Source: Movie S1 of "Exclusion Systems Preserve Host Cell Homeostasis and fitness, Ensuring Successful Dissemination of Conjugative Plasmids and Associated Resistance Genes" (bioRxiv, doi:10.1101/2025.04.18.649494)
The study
The authors delete the F plasmid's two exclusion genes, traS (entry exclusion, inner membrane) and traT (surface exclusion, outer membrane), which normally make a plasmid-carrying cell a poor recipient for the same plasmid. They use live-cell microscopy to examine plasmid behaviour and host physiology.

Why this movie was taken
In a clonal population all cells are genetically identical, so resistance markers cannot be used to measure transfer; a fluorescent reporter is used instead. All cells carry the double-deletion plasmid FΔtraST and a chromosomal ssb-ypet fusion. Ssb-Ypet, the fluorescent single-strand binding protein, gathers on single-stranded DNA, the form in which the plasmid is transferred. Single panel: phase contrast in grey, with Ssb-Ypet intensity as a colour scale, apparently dark blue/purple (low) through red and orange to yellow-white (high). Cells grow in a microfluidic chamber at 37 °C. The printed clock runs 0 to 90 min, about 1 min per frame (91 frames). Scale bar 1 µm.

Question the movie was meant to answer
Where and when do Ssb-Ypet foci appear in these cells over time, how bright are they, and how are they placed relative to neighbouring cells?

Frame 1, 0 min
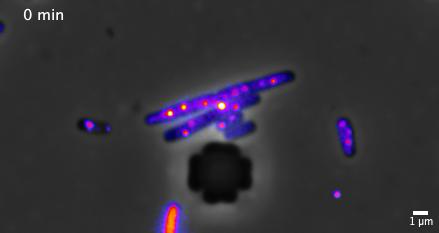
These *E. coli* cells all carry FΔtraST, so each has the conjugation machinery to be a donor but lacks the barriers that would make it a poor recipient. Work on F shows that the donor's relaxase nicks the plasmid at oriT and a type IV secretion system passes one strand into the attached neighbour. Ssb coats single-stranded plasmid DNA in the recipient and can also do so in the donor, until complementary-strand synthesis makes it double-stranded. TraT normally hinders stable mating contacts and TraS blocks DNA entry, so the movie asks whether sister cells now transfer F among themselves. Ssb also binds at chromosomal replication forks, so a focus alone does not prove transfer.

At the start, several rods lie tightly side by side, giving long shared contacts. Most hold modest Ssb-Ypet foci over a diffuse pool of free protein, and the isolated rod to the right has similar dim foci, probably replication forks. A few foci in the cluster are much brighter: two in the long upper rod or chain, and the strongest where it meets its neighbours. Those are candidates for plasmid ssDNA, though DNA damage could also load extra Ssb. The uniformly bright cell beyond the pillar is perhaps a compromised, autofluorescent cell, and its signal is not a focus.

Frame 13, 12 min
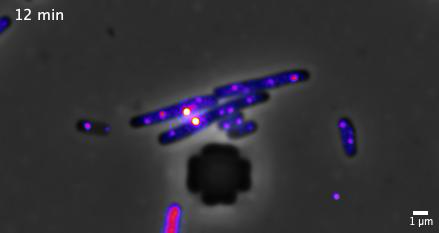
The clustered cells go through two bouts of heavy Ssb loading, probably repeated F transfer between sisters. The bright Ssb-Ypet focus at the crowded contact grows until about 4 min, while the long lower rod loses its diffuse signal and other foci, so the new ssDNA is drawing on that cell's limited Ssb pool. From 1 to 3 min a second strong focus stands across from it in the upper right rod, so two neighbours may hold ssDNA at this junction. By 8 min the large focus has faded and the diffuse signal has returned, so Ssb was released rather than bleached. Conversion to double-stranded DNA would explain that.

At 11 min two intense foci appear together, facing each other across the contact between the lower rod and the upper left rod, and both cells' free pools dim. In other F matings most transfers also light up both partners within the same minute (PMC9849209). This fits ssDNA in donor and recipient at one junction, though direction cannot be read. A brief bright focus near a free pole at 2 min shows that not all strong foci sit at contacts.

The upper "rod" is two cells: their diffuse pools differ by 4 min and they visibly part by 12. The isolated rod keeps only modest foci, consistent with replication forks.

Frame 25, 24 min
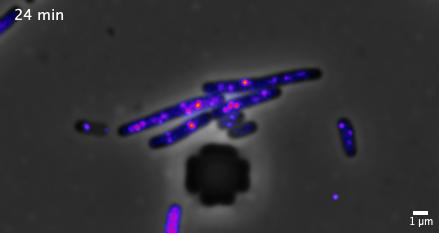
Ssb loading moves from one sister-cell contact to another, as expected if F transfer is repeated and short-lived. The facing foci fall out of step: the upper left rod's focus weakens by 16 min while the lower rod's peaks, nearly emptying its diffuse Ssb pool along the whole length. Two minutes later that focus has shrunk and the pool is back, so the lower rod was probably still one cytoplasm, and Ssb is quickly recycled as ssDNA becomes double-stranded.

At 19 min one intense focus appears at the contact between the upper left rod's inner end and the lower rod's right half, and by 20 it has a partner. In other F matings the recipient's focus leads by a minute or two in about a fifth of transfers (PMC9849209), but here the lead is only a hint of direction. By 21 the pair is at its largest, with another strong focus farther back in the upper left rod, and both pools are depleted. A close bright pair inside that rod follows at 23, and by 24 min all are modest. DNA damage is less likely to give such paired bursts.

The clustered rods elongate, and the lower one seems to be dividing. The isolated rod lacks bursts but barely grows, so its foci are less certainly active forks and it is a weak control.

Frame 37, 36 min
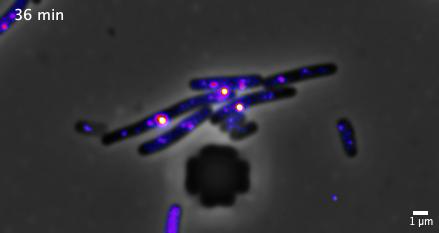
The sister cells keep loading Ssb in short bursts, mostly where the upper left rod's inner end meets its neighbours, so F transfer there is probably repeated. Intense foci flank this junction at 26 min, lie in a row across it at 28, and return at 30, 34 and 36. A second contact, between the upper left and lower left rods, flares at 28 min. Direction still cannot be read, and the strong focus midway along the upper left rod at 32 and 36 min has no equally bright partner.

Division adds new neighbours: the upper right rod splits, and the lower rod's halves now have separate pools. At 26 and 34 min only the right half is depleted beside its bright foci, so septation has probably sealed it. Depletion is an imperfect guide, since the outermost upper daughter is dim at 36 min with only modest foci. The isolated rod neither flares nor visibly grows.

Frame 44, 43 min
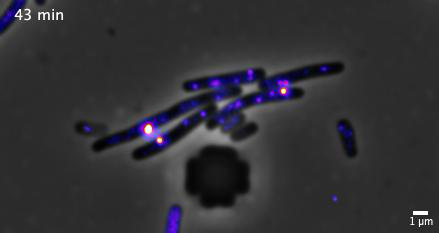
The inner junction shuts down and Ssb loading moves outward to two other sister-cell contacts, as expected if any touching pair can transfer F. Both intense inner foci collapse by 37 min and diffuse Ssb-Ypet returns around them, so that ssDNA was covered or converted within about a minute.

The upper left rod's midway focus lasts longer. It elongates at 38 min and swells again at 39, when a weaker focus appears opposite it in the lower left rod for one minute, so this site may have begun a further transfer. It gives way to modest foci at 41. At 42 min a strong focus forms nearly 1 µm farther out along the same contact, facing a growing one in the lower left rod. By 43 both are intense and both pools are depleted. The new position suggests a new mating junction rather than one continuous transfer.

At the far right contact, the lower right rod's focus flares at 42 min and drains its pool, while its upper neighbour shows only modest facing foci. This asymmetry may reflect unequal ssDNA in donor and recipient, but direction remains unreadable. The isolated rod still shows no burst.

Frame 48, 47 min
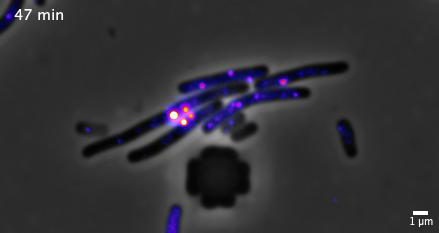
The two left sister cells end one round of Ssb loading and quickly begin another farther inward along their shared contact, so F transfer between them is probably repeated at new junctions. The lower left rod's intense focus is gone by 44 min and its partner has shrunk, while both diffuse Ssb-Ypet pools recover. By 45 min a new facing pair has formed, while a fading focus, probably the remnant of the earlier one, persists in the upper rod. The new pair brightens through 46 min.

By 47 min two weaker foci have joined it, giving a cluster of four across the junction. These could be a second transfer or separate ssDNA stretches from one. Both rods' outer halves are nearly emptied of free Ssb, but some remains toward their inner ends, perhaps because septa are forming, though no clear constriction shows.

At the far right contact, the lower right rod's focus stays intense to 44 min, then disperses by 45 as its pool returns. The isolated rod still shows no burst.

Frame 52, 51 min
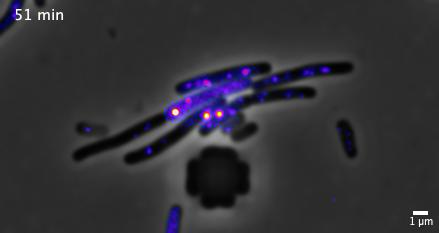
The two left sister cells end their shared round of Ssb loading unevenly, while a new contact becomes active. The lower left rod's foci fade through 49 min and are gone by 50, probably because its ssDNA became double-stranded. The upper left rod's main focus stays intense and shrinks only slightly by 51, so ssDNA persists longer there; this does not reveal which cell was the donor.

As that rod's second focus weakens, diffuse Ssb-Ypet refills only its inner half, stopping sharply beside the main focus. This strengthens the case for a closed septum. The outer daughter stays dark with only modest foci, probably having been sealed off while most of the shared Ssb was bound on the inner side. Such unequal inheritance could also explain the dim outermost upper daughter.

By 50 min, facing foci flare across the contact between the lower left and lower right rods' inner ends, and brighten by 51 as the lower right rod's pool drains, suggesting another transfer. The upper middle cell's focus at 48 min is brief.

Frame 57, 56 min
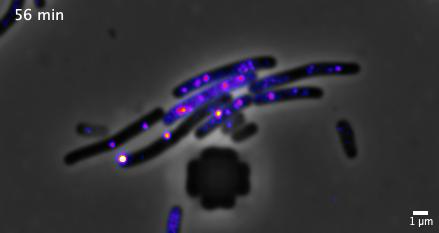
The Ssb loading disperses to new places as older rounds end, so the sister cells probably start fresh F transfers as neighbours shift. The facing foci between the lower left and lower right rods break up by 53 min and are gone by 54, with diffuse Ssb-Ypet returning. One strong focus reappears there at 55, without an equal partner.

The lower left rod instead loads Ssb in its outer half. A focus there brightens to 53 min and fades as another arises at the outer pole, the brightest by 55. This could be new ssDNA or the same ssDNA moving. The rod's pool drains, and only modest foci lie in the outer daughter alongside, so transfer at this pole is plausible but unproven. By 56 a second strong focus has grown farther inward in the same rod, near the inner daughter's outer pole.

A gap now separates the upper left rod's two daughters, confirming the septum inferred from their unequal pools. The inner daughter's long-lived focus splits at 54 min, then weakens while shifting inward, perhaps as ssDNA is converted. The lower right rod also appears to divide.

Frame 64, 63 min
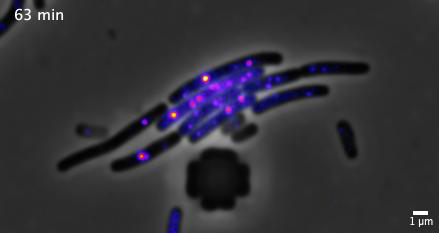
The sister cells' Ssb loading leaves the lower left rod's pole and shifts to contacts in the upper cluster, as continued F transfer would predict. The polar focus dims at 57 min, rebrightens at 58 and is gone by 59, with free Ssb-Ypet returning. A visible gap separates that pole from its neighbour, so this round has no clear mating contact, although F pili can bridge short gaps in other work. The strong focus between the lower rods also holds through 58 and is gone by 59.

At 57 the lower left rod and the inner daughter briefly show facing foci where they touch. The inner daughter's outer-end focus fades at 58 and is intense again from 59 without a clear partner. The upper middle cell brightens at 57, holds one or two strong foci at 60–61, weakens at 62 and flares again at 63. Foci face it in the inner daughter below at 59 and 61, a plausible mating pair.

The lower left rod now divides: by 63 its outer daughter is nearly empty around one focus, while its inner daughter keeps diffuse Ssb, though crowded neighbours may add haze. The upper outer daughter stays dark but keeps growing, to about 8 µm with no visible constriction. The isolated rod has lost nearly all its signal by 60, probably through bleaching, so its silence no longer serves as a comparison.

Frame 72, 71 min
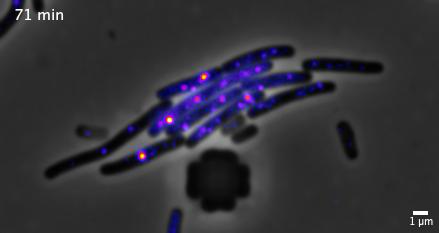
Most sister cells still load Ssb in brief bursts, but the upper middle cell now holds ssDNA far longer. Its focus stays intense from 63 to 70 min and weakens by 71. A facing focus in the cell below is strong only at 67 min. In other F matings a conjugative focus lasts about 3 min, and established pairs often transfer again at the same membrane position (PMC9849209), so several transfers through one junction could look like this. Slow conversion or damaged DNA would too.

The inner daughter's outer-end focus instead pulses: it collapses by 65, flares at 67, fades at 68–69 and is intense again by 71, as fresh rounds of transfer would look. The lower left outer daughter's focus divides in two at 66–67, then re-forms as one by 68 and brightens at 69, while its free Ssb stays low.

At the right, foci of moderate strength appear in the upper inner daughter from 64 to 68 and briefly in the lower rod at 68. The outermost upper daughter has separated and keeps only modest foci. The upper middle cell also appears to be dividing, and diffuse Ssb recovers in its left half as the focus weakens.

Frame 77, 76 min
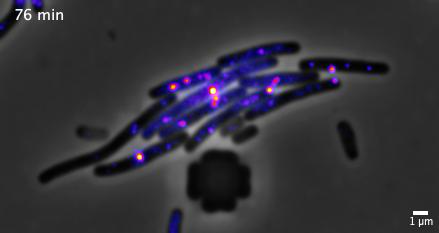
The sister cells keep swapping mating partners within minutes, and the inner daughter's outer-end focus now gains the partner it lacked. A facing focus appears in the cell below at 72 min. Both are intense by 73 as that cell's free Ssb drains, and then the inner daughter's focus fades first. By 76 both are modest and the pool is back, so F transfer is now more likely there, though the direction is still hidden.

A row of foci then spans the upper middle cell and inner daughter at 75, and by 76 an intense row crosses from the inner daughter into the cell below. One cell may thus mate with different neighbours in succession. At the right, another close pair flares at 73–74 and lingers.

The outermost upper daughter, quiet until now, shows a brighter focus at 76, opposite one near the lower right rod's pole. A gap separates them, so transfer is only possible. The lower left outer daughter's focus persists without a partner, suggesting slow conversion or damage.

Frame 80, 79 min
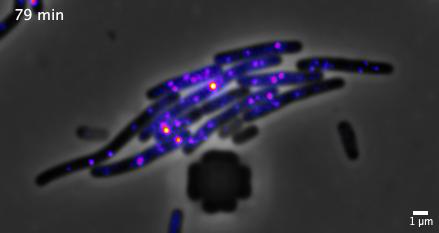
The sister cells close several Ssb rounds almost together and open a new one, so the F transfers are probably brief and partners change quickly. The inner daughter's intense focus persists while its neighbours' foci turn over: those in the cell below are gone by 77 min, and one in the upper middle cell flares at 78 and collapses by 79. This supports successive mating with different neighbours, but direction is still hidden.

The lower left outer daughter's long-lived focus weakens at 77 and is modest by 78, as diffuse Ssb partly returns. Its ssDNA was therefore resolvable, whether slowly converted plasmid or repaired damage. A new pair then grows where its inner end meets the cell above, intense by 79, as that upper cell's pool becomes patchily depleted.

At the right, the outermost upper daughter's focus peaks with its facing partner at 77, outlasts it, and disperses by 79, making transfer near that gap more likely.

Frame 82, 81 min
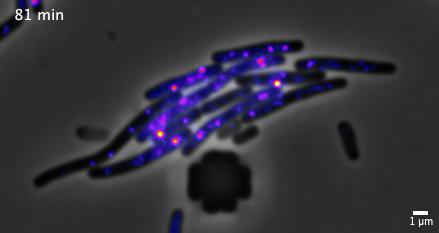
The sister cells end one long Ssb round, start two new ones and sustain a third, so F transfer probably continues at several contacts independently. The inner daughter's focus, intense at 79 min, weakens at 80 and is gone by 81, consistent with its ssDNA finally becoming double-stranded.

As it fades, the upper middle cell's outer half flares at 80 min. One very intense focus leaves that end almost empty of free Ssb-Ypet, then shrinks by 81 as the pool returns. It has no equally bright partner, so transfer is plausible but a brief ssDNA gap from damage is not excluded.

At the lower left contact, both facing foci dim at 80 and rebrighten at 81. This could be a second transfer through the same junction, though a small focal shift could dim both together.

At the right, the upper inner daughter's focus grows steadily to intense by 81 as its free Ssb drains, while the cell below shows only modest foci.

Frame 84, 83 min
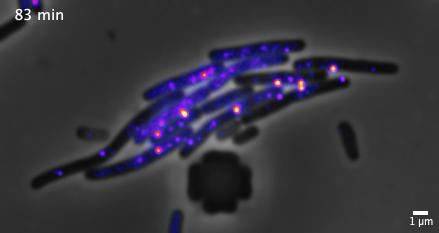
The sister cells at the right start a second heavy Ssb round beside one still in progress, so the upper inner daughter is probably transferring F through two contacts at once. Its intense focus persists through 83 min with only a modest focus opposite it, but by 82 a tight pair flares farther outward, straddling its contact with the lower right rod, and stays bright. The lower right rod loses most of its diffuse Ssb-Ypet as this happens, which supports ssDNA on both sides of the junction, with direction still hidden.

By 83 the outermost upper daughter again concentrates its Ssb in one bright focus, with a weaker one near the lower right rod's pole. Their pairing at 77 makes repeated transfer there plausible.

In the cluster's middle, two further foci grow intense by 83, one near the inner daughter and one in a lower rod without a clear partner. The lower left pair persists but shifts.

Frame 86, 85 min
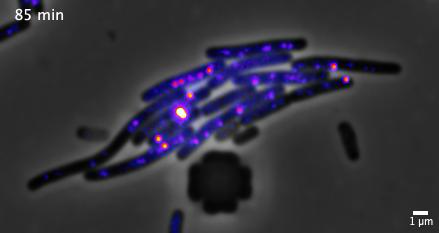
The sister cells at the right finish one Ssb round while those in the middle build one of the heaviest yet, so F transfer probably still starts and stops independently at each contact. The tight pair between the upper inner daughter and lower right rod weakens slightly at 84 min and is gone by 85. The upper daughter's other focus also fades, and diffuse Ssb-Ypet returns clearly in that cell, consistent with ssDNA becoming double-stranded. It returns only faintly in the lower right rod, whose outer part still carries a polar focus. That focus strengthens at 84 as the outermost daughter's opposite it peaks, and by 85 both have weakened to a similar level. Their rise together strengthens the case for repeated transfer there.

In the middle, the focus near the inner daughter swells through 85 as the surrounding free Ssb drains. Its elongated shape may be two unresolved foci across a contact, several plasmid strands, or damaged DNA. Another focus appears beside it at 84 and dims by 85.

At the lower left, a row of foci resolves to a facing pair by 85. The lower rod's focus without a partner briefly splits and fades, so its ssDNA was short-lived.

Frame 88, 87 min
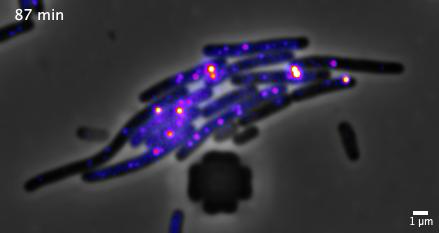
The sister cells in the middle dismantle their largest Ssb assembly while two other contacts load heavily, so F transfer probably continues one junction at a time. At 86 min the swollen focus near the inner daughter shrinks to a bright spot with a smaller companion. This favours two ssDNA clusters, though not necessarily in separate cells. One compact focus remains by 87 as diffuse Ssb-Ypet returns around it, which suits conversion to double-stranded DNA better than lasting damage. Another focus appears nearby at 87. The haze there may be released Ssb or overlapping cells, so its host is unclear.

At the right, a tight pair flares at 86 and intensifies by 87 where the outermost upper daughter's inner end meets the cell below, whose pool drains. By 87 another pair appears at the upper middle cell's inner end, leaving its outer half nearly empty.

The outermost daughter's older focus fades from 86 while the lower right rod's polar partner becomes intense and stays so to 87, so the two sides clear unequally. The lower left pair loses one of its foci by 86.

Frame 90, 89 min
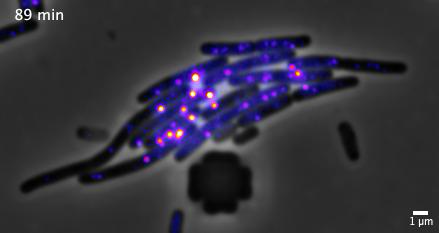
The sister cells in the middle now load Ssb at many junctions at once, so F transfer probably spreads as more neighbours become available. The pair at the upper middle cell's inner end weakens at 88 min and is gone by 89, while a focus farther out in that cell grows intense opposite one in the inner daughter. Two more close pairs stand out nearby by 89. Some pairs flank a narrow gap, so these cells may be joined by pili or touch out of focus, but neither is visible.

In the lower cluster, one focus becomes a row of three or four at 88 and persists as the lower left rod's outer half loses its diffuse Ssb-Ypet, perhaps drawn to that ssDNA. The haze there clears within the same minute although the cells stay as crowded, so much of it was probably free Ssb that the new ssDNA took up.

At the right, the tight pair is still intense at 88 and fades to two weaker foci by 89. The lower right rod's polar focus is gone by 88, and free Ssb spreads back through that outer half, which a constriction now sets apart. Even this long-lived ssDNA thus clears within about a minute once resolution begins.

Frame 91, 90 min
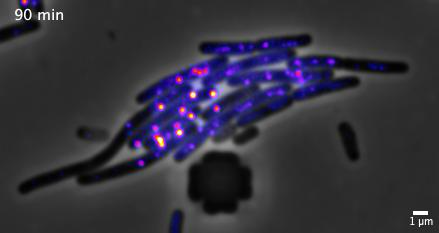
The sister cells break down one large Ssb assembly while keeping others, so F transfer probably still runs independently at each contact when the movie ends. The upper middle cell's intense focus becomes three weaker ones within a minute, and a separate focus farther out strengthens. The three could be ssDNA stretches separating as they become double-stranded. The inner daughter's facing focus stays intense, another case of unequal clearing.

In the lower cluster, the row reorganises into two strong foci, one elongated, each with a weaker one nearby. Close packing leaves their hosts uncertain. The pair across the central gap dims and moves apart, while the far right pair fades further.

Overall, heavy Ssb loading recurs mainly where sisters touch or nearly touch, often as facing foci that clear within minutes. Repeated transfer fits best, but direction, completed transfer and dependence on losing TraS and TraT cannot be read without plasmid markers and an exclusion-competent control.

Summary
These *E. coli* sisters all carry FΔtraST, so any touching pair has mating machinery without either exclusion barrier. In F transfer, one plasmid strand enters the recipient, and Ssb can coat ssDNA in both partners (PMC9849209). Ssb-Ypet therefore reports ssDNA, not transfer itself.

At 0 min a few packed rods hold modest foci and one intense focus at a crowded contact. Intense foci then come and go throughout, often facing each other across a contact: at 11–16 and 20–21 min, along the left pair at 42–47, between lower rods at 50–52, and at several contacts from 72 on. Many clear within one to a few minutes as diffuse Ssb returns. That matches the 2 to 3 min mean lifespan of conjugative foci in other F matings (PMC9849209) and fits conversion to double-stranded DNA in the recipient, and strand export or resynthesis in the donor. A few sites stay bright for about eight to ten minutes (upper left rod 45–54, upper middle cell 63–70). These could be repeated transfer through one junction, which is common in established F pairs (PMC9849209), slow conversion or damage. Growth and division create new neighbours, and by 89–90 min many junctions are active together. Repeated transfer between sisters is the likeliest explanation.

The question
The movie answers where, when and how bright clearly, but only partly what the foci mean. Modest foci are scattered along most cells, probably including replication forks. Intense foci recur from 0 to 90 min, mainly where sisters touch or nearly touch; the facing pair at 43 min and the close foci at the right at 83 min show this best. The strongest saturate or nearly saturate the scale while emptying the cell's diffuse pool. Others lack an equal partner, such as the lower left outer daughter's at 71 min. Direction and completed transfer cannot be read. The isolated cell never flares, but it lengthens only about a fifth in 90 min and has lost nearly all its signal by 60, probably by bleaching, so it is a poor control. No exclusion-competent strain is shown.

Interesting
1. Free Ssb may become limiting. Intense foci coincide with dark cytoplasm (21 and 43 min), and the pool returns when they clear. In ordinary F transfer the incoming strand also takes most of the recipient's Ssb and halves the fork foci, yet replisomes do not collapse (PMC9849209). I am fairly confident about the redistribution, but whether back-to-back rounds harm replication or repair is a guess. Raising Ssb levels while tracking forks and an SOS reporter would test this.

2. Facing foci often differ in brightness and clear unequally: at 50 min the lower left rod's are gone while its partner's persists. With marked cells, the recipient's focus is on average brighter and lasts slightly longer than the donor's (PMC9849209), so the brighter, longer-lived partner may be the recipient. The averages overlap too much to assign any single pair here. Marking donors and recipients separately, with a ParB reporter for double-stranded plasmid, would test it.

3. The upper left outer daughter grows to about 8 µm by 63 min with no visible constriction, and stays dark with modest foci. In the study's companion Movie S2, FΔtraST cells become long filaments, while SDS-treated cells and those lacking TraI as well stay short, so delayed division probably depends on transfer. Whether this cell is an early case is a guess: it shows few bursts itself, may have inherited little Ssb, and bleaching may add to the dimness. An unseen septum could also make it two cells. A membrane dye, an SOS reporter and a *sulA* deletion would help, with plasmid-free cells as controls.

